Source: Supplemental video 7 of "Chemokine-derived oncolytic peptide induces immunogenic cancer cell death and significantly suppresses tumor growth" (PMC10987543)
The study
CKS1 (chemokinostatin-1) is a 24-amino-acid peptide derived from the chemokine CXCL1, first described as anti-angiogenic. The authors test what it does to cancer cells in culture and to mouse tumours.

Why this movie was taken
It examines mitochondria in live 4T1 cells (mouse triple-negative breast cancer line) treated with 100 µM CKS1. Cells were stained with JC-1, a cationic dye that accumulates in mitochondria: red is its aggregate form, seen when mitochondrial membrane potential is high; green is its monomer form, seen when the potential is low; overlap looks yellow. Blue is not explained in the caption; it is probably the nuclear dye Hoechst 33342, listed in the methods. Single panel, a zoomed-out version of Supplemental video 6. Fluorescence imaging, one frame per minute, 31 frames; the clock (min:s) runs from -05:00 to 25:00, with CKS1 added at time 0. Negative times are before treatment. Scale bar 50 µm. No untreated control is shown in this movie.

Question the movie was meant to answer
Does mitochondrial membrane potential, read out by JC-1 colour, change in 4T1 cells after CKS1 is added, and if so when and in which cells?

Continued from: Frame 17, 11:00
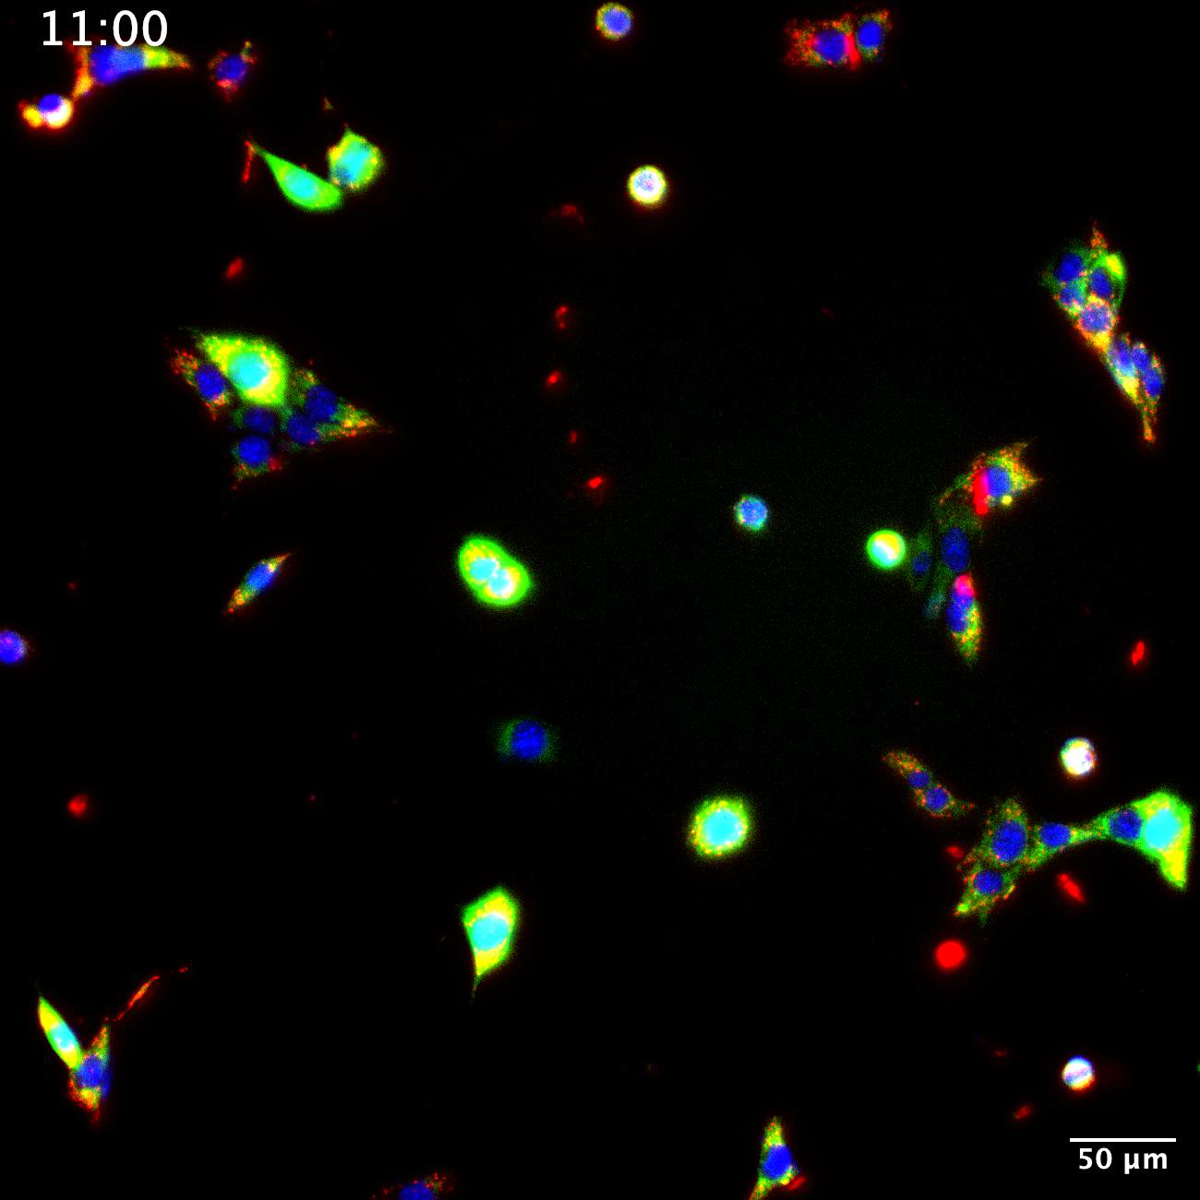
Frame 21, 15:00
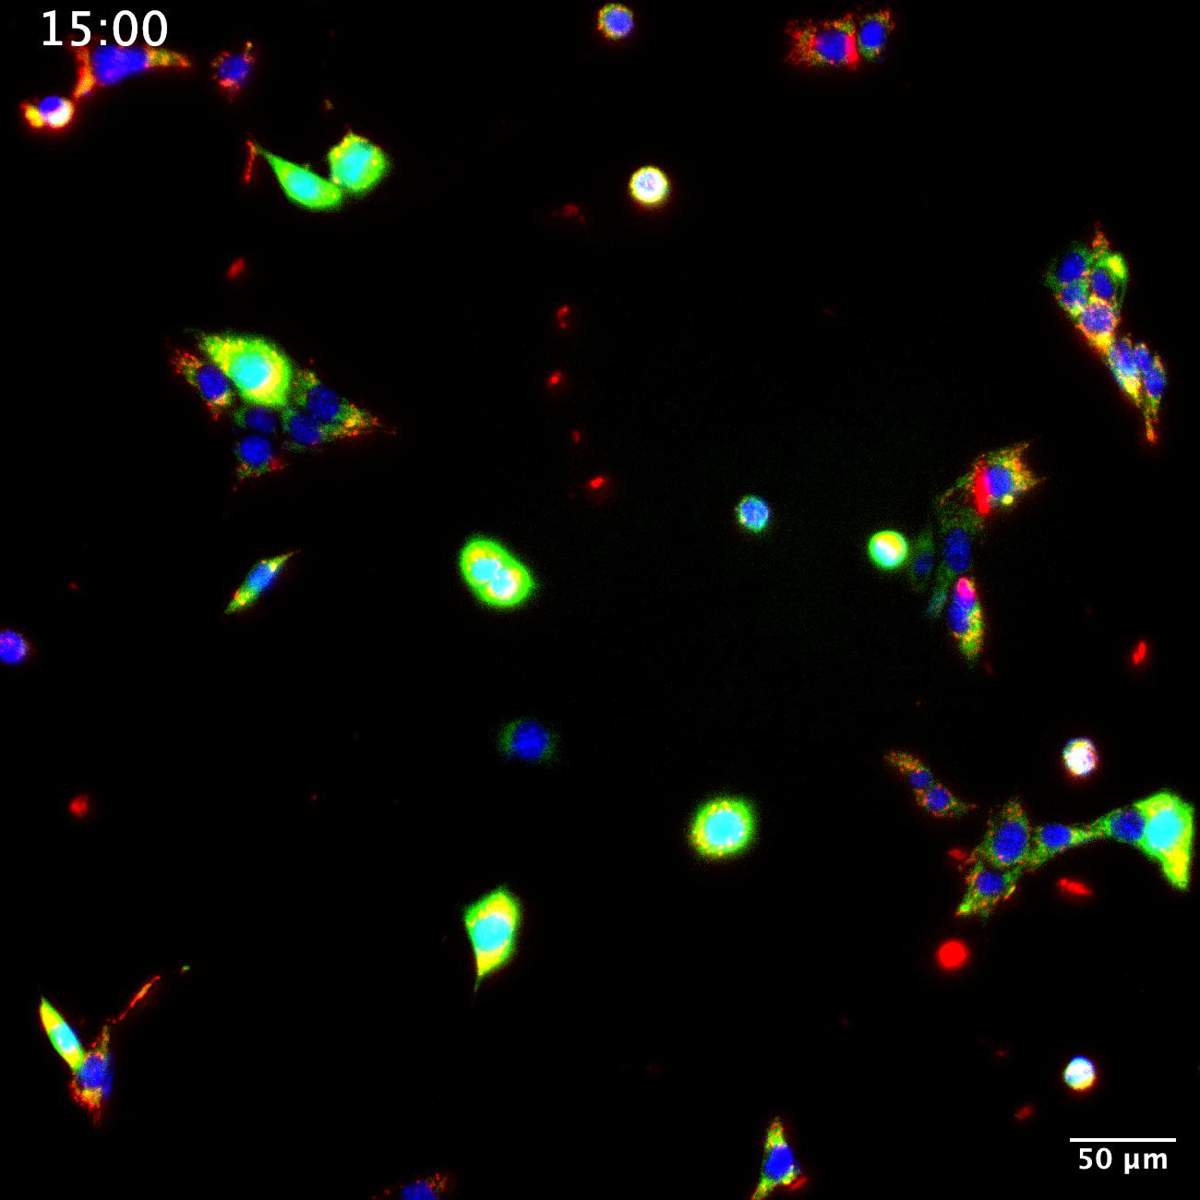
Two late mitochondrial failures begin while the rest of the population stays put. The small isolated spindle cell loses aggregate at its outer tips, about half at the longer end since 11:00, and at 15:00 monomer spreads there and through its cytoplasm. The large rounded cell keeps some grains but starts releasing dye: in the authors' close-up of it (Supplemental video 6), monomer over its nucleus rises by about a third over these four minutes. Both fit falling inner-membrane voltage.

The strongly monomer-positive 4T1 cells, including the elongated cell, its neighbour, the touching pair and the chain-end cell, show no recovery, and the neighbour becomes rounder and more monomer-filled. Many granular cells, including those in the lower chain, still hold aggregates.

Faint monomer in the middle cluster and isolated nucleated cell dims with the medium by 14:00, then returns with it at 15:00. Such synchrony suggests a fluctuating background rather than mitochondria repolarising together, and the spindle and rounded cells rise above it. CKS1 has been present for 15 minutes, yet sustained collapse remains confined to a subset, perhaps the more vulnerable cells; light damage is still not excluded.

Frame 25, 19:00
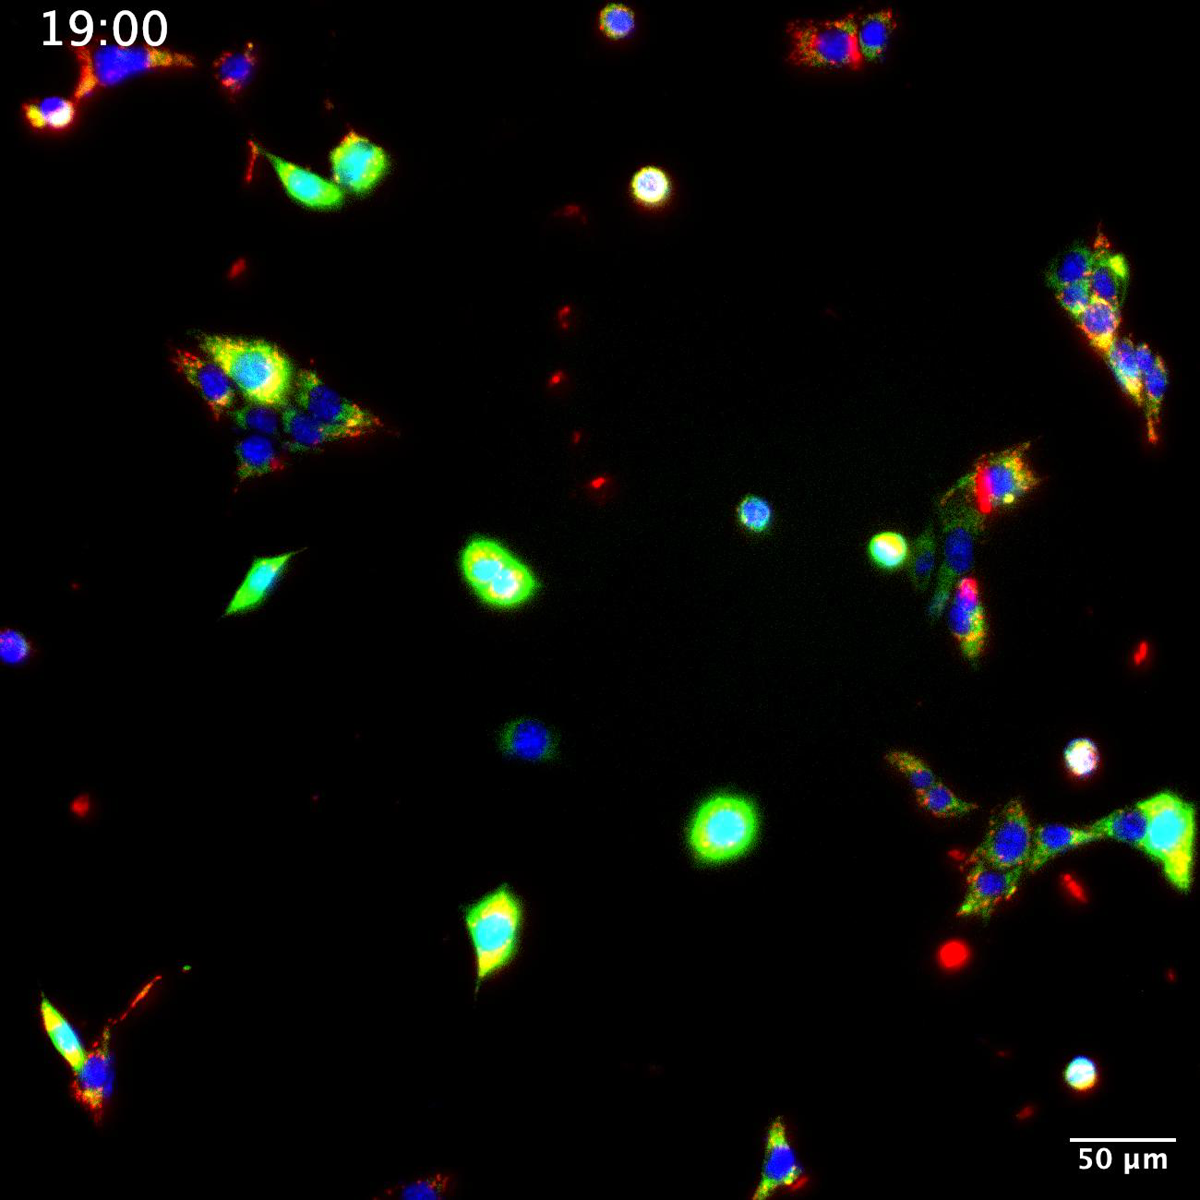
The small isolated spindle cell and the large rounded cell now lose mitochondrial voltage almost completely, in parallel. In the spindle cell the outer tips have already lost their aggregate; grains in the arms beside the nucleus persist through 16:00, thin out at 17:00 and are nearly gone by 19:00, when monomer fills the cytoplasm and covers the nucleus. Its slow decline thus ends in a collapse of about four minutes. The large rounded cell loses most of its rim grains over the same minutes as monomer spreads outward and over the nucleus. Monomer elsewhere dims at 16:00, so a general brightness fluctuation cannot explain either exchange. Fast failure after a slower decline would fit permeability-transition pore opening or exhausted respiratory reserve, but JC-1 cannot distinguish them.

The heavily loaded left-hand cell instead dims in monomer without regaining aggregate, suggesting dye loss or bleaching rather than repolarisation. Most granular cells still hold aggregates at 19 minutes, so susceptibility remains uneven; delayed CKS1 action and cumulative light damage both remain possible.

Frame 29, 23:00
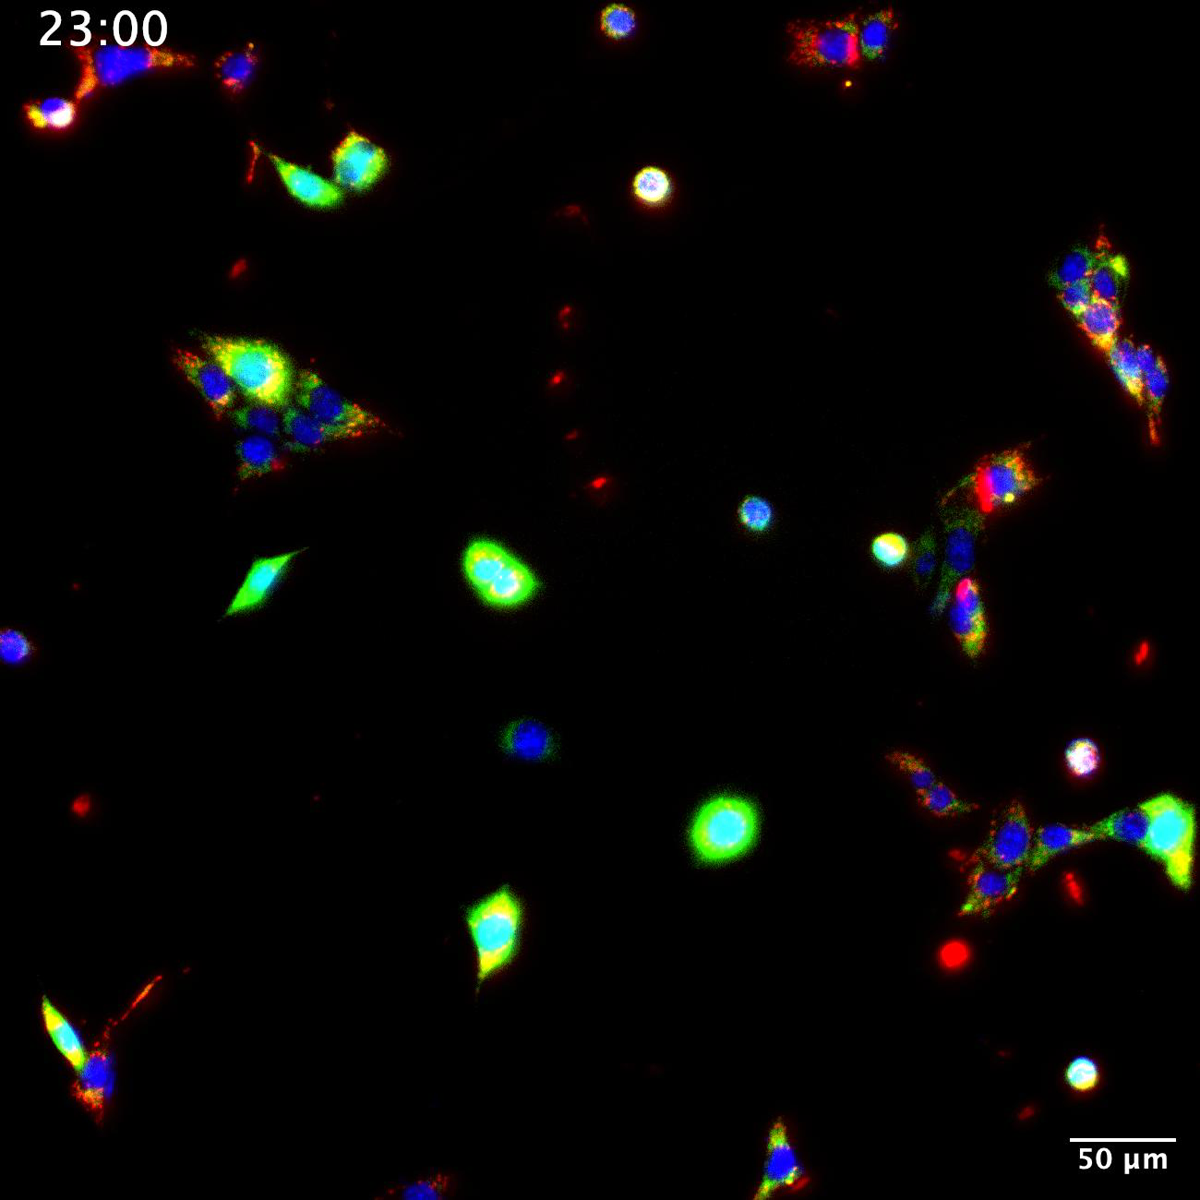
Mitochondrial voltage now appears to reach a plateau, with no new cell collapsing over these four minutes and no collapsed cell clearly recovering. The small isolated spindle cell stays filled with monomer, so its depolarisation persists, and the large rounded cell loses nearly all of its last bright grains. The touching pair and chain-end cell also remain rich in monomer.

The earliest casualties change differently. The elongated cell, its neighbour and a rounded cell beside the middle cluster lose some monomer by 21:00 without regaining aggregate, while the recently collapsed cells keep theirs. Leakage through a failing plasma membrane could do this, as could bleaching. The cells keep their outlines, but JC-1 can stay bound to membranes, so a filled outline does not prove the surface membrane intact; in the authors' calcein movie of CKS1-treated 4T1 cells (Supplemental video 5), cells begin to bleb and lose dye at about this time.

Granular cells in the lower chain and left-hand cluster show aggregates more distinctly at 23:00, but faint monomer dims with the medium, so this is weak evidence for repolarisation. A plateau despite continued imaging weakens a simple cumulative light-damage explanation without excluding it.

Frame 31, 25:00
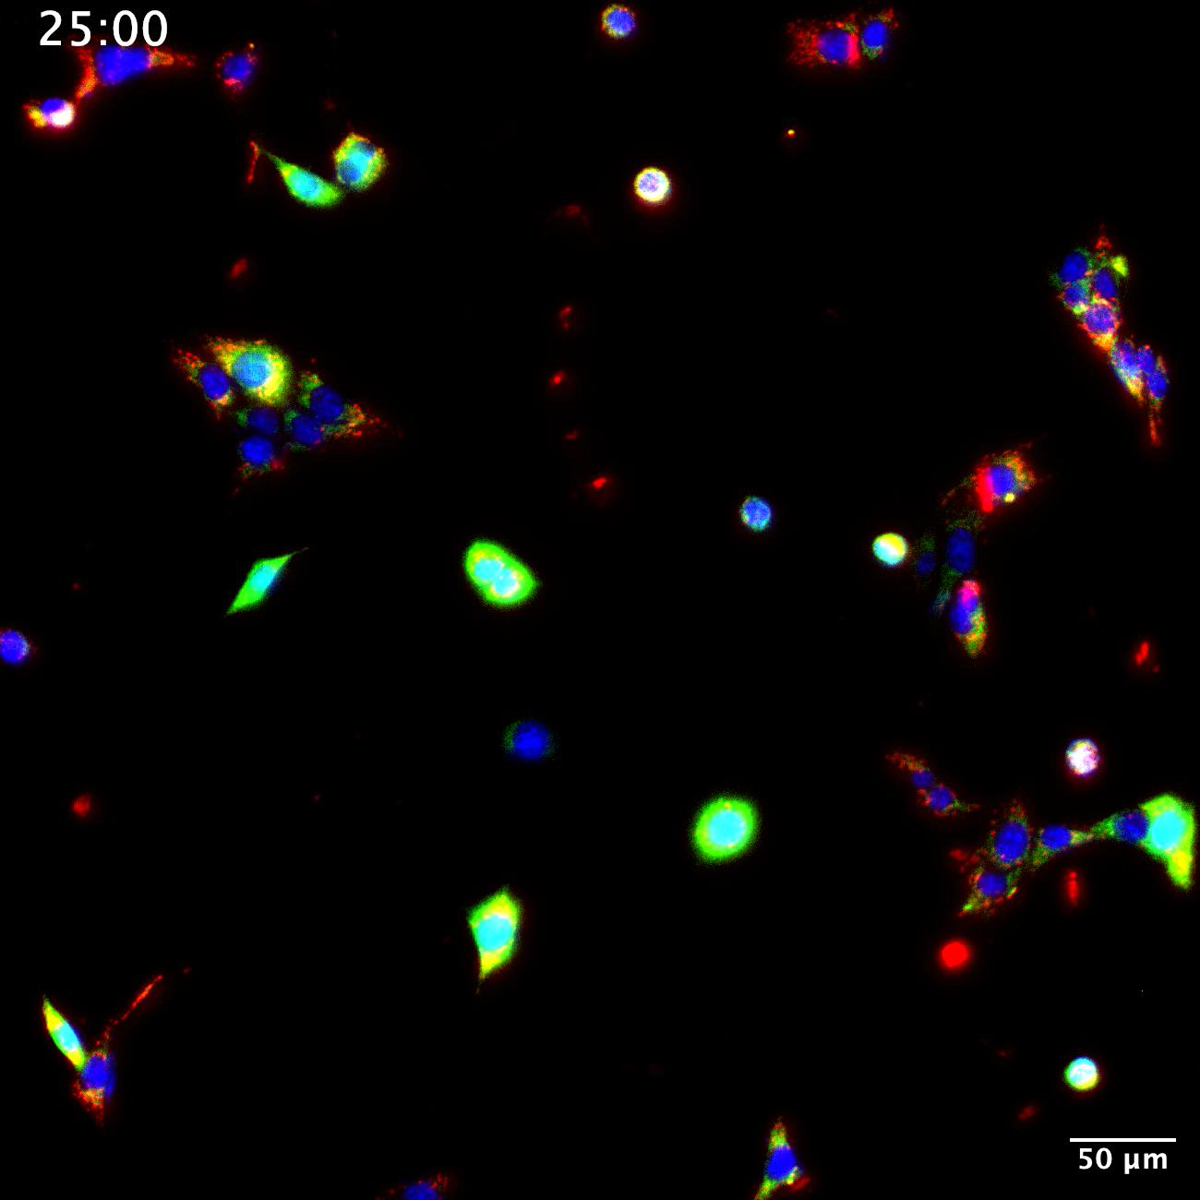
Mitochondrial voltage holds its plateau to the end of the recording: no further 4T1 cell collapses, and none clearly recovers. The small isolated spindle cell, touching pair, large rounded cell and chain-end cell stay filled with monomer and keep their outlines.

Monomer dims at 25:00 in nearly all cells together, including the left-hand cluster, middle cluster and isolated nucleated cell, again suggesting a background or detection change rather than shared repolarisation. As monomer dims, aggregate grains show again at the rim of the elongated cell's neighbour, so some of its mitochondria probably still hold voltage.

Over 25 minutes with CKS1, a subset of cells loses voltage, the elongated cell within about five minutes and the spindle and large rounded cells between about 14 and 19 minutes. Granular cells in the lower chain keep almost all of their grains, dimmer by about a fifth, which is no more than cell-free dye deposits fade. Those cells therefore give no evidence of depolarisation. CKS1 may drive or hasten failure in the responders, whose aggregate was steady beforehand, but pre-treatment drift in other cells and the missing control leave causation unproven.

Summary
4T1 mitochondria use respiratory proton pumping to hold an inside-negative voltage, which powers ATP synthesis and concentrates JC-1 into aggregates; when voltage falls, monomer escapes into the cytoplasm. At -05:00 most attached cells hold aggregates, but a few are already monomer-rich, and the chain-end cell and several rounded cells gain monomer before treatment. At 00:00 liquid arrives, since loose bodies are displaced, and monomer appears in many cells at once, mostly because weak monomer becomes visible. Individual collapses follow. The elongated cell exchanges aggregate for monomer between about 01:00 and 07:00, its neighbour loses roughly 40 percent of its aggregate by 11:00, and the spindle and large rounded cells fail together between about 14:00 and 19:00. The field-wide monomer steps at 09:00, 15:00 and 25:00 are background changes. From 19:00 to 25:00 no new cell collapses. Granular cells keep their aggregate grains throughout.

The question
Yes, in a subset of cells. Comparing -01:00 with 07:00 shows the elongated cell's aggregate falling to about half while monomer fills it; its neighbour follows. Comparing 14:00 with 19:00 shows the spindle and large rounded cells collapse. These four held steady aggregate for five minutes before CKS1. The broad monomer gain at 00:00 should not be counted: the authors' close-up of the large rounded cell (Supplemental video 6) shows no rise in that minute. The slower aggregate loss in most other cells, roughly 20 to 40 percent by 25:00, is matched by fading of cell-free dye deposits, so bleaching or dye dilution may explain it. At 25:00 cells in the lower chain, left-hand cluster and upper-right pair still hold aggregates. The movie cannot assign the cause to CKS1, because some cells were already changing and handling, vehicle and light lack a control. Saturation and shifting background prevent reliable visual ratios.

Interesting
1. The spindle cell loses aggregate at its outer tips first and beside its nucleus last, then collapses within about four minutes. Peripheral mitochondria may fail earlier, perhaps because peptide reaches thin processes first, or thicker cytoplasm may keep aggregates visible longer. Confidence is moderate for the order in this one cell and low for the cause; confocal TMRM imaging at seconds resolution, with and without cyclosporin A, would test spatial order and pore opening.

2. Cells with the same nominal exposure fail minutes apart or not at all. Tagged CKS1 enters cells abruptly and one by one in the authors' Supplemental video 2, so uneven entry could set the timing; another amphipathic cationic peptide, LTX-315, also dissipates mitochondrial voltage in cancer cells (PMC4694939). Pre-existing stress is an alternative. Imaging tagged CKS1 and TMRM in the same cells, with vehicle and illumination controls, would separate them.

3. Mitochondrial collapse may precede loss of the plasma membrane barrier. In the authors' calcein movie (Supplemental video 5), few 4T1 cells have lost calcein by 19 minutes, about half by 25 and over nine tenths by 34, whereas the collapses here occur by 19 minutes. These are separate experiments, and JC-1 retention does not prove an intact membrane, so confidence in the order is low. Imaging TMRM with a membrane-impermeant dye in the same cells, past 35 minutes, would settle it.

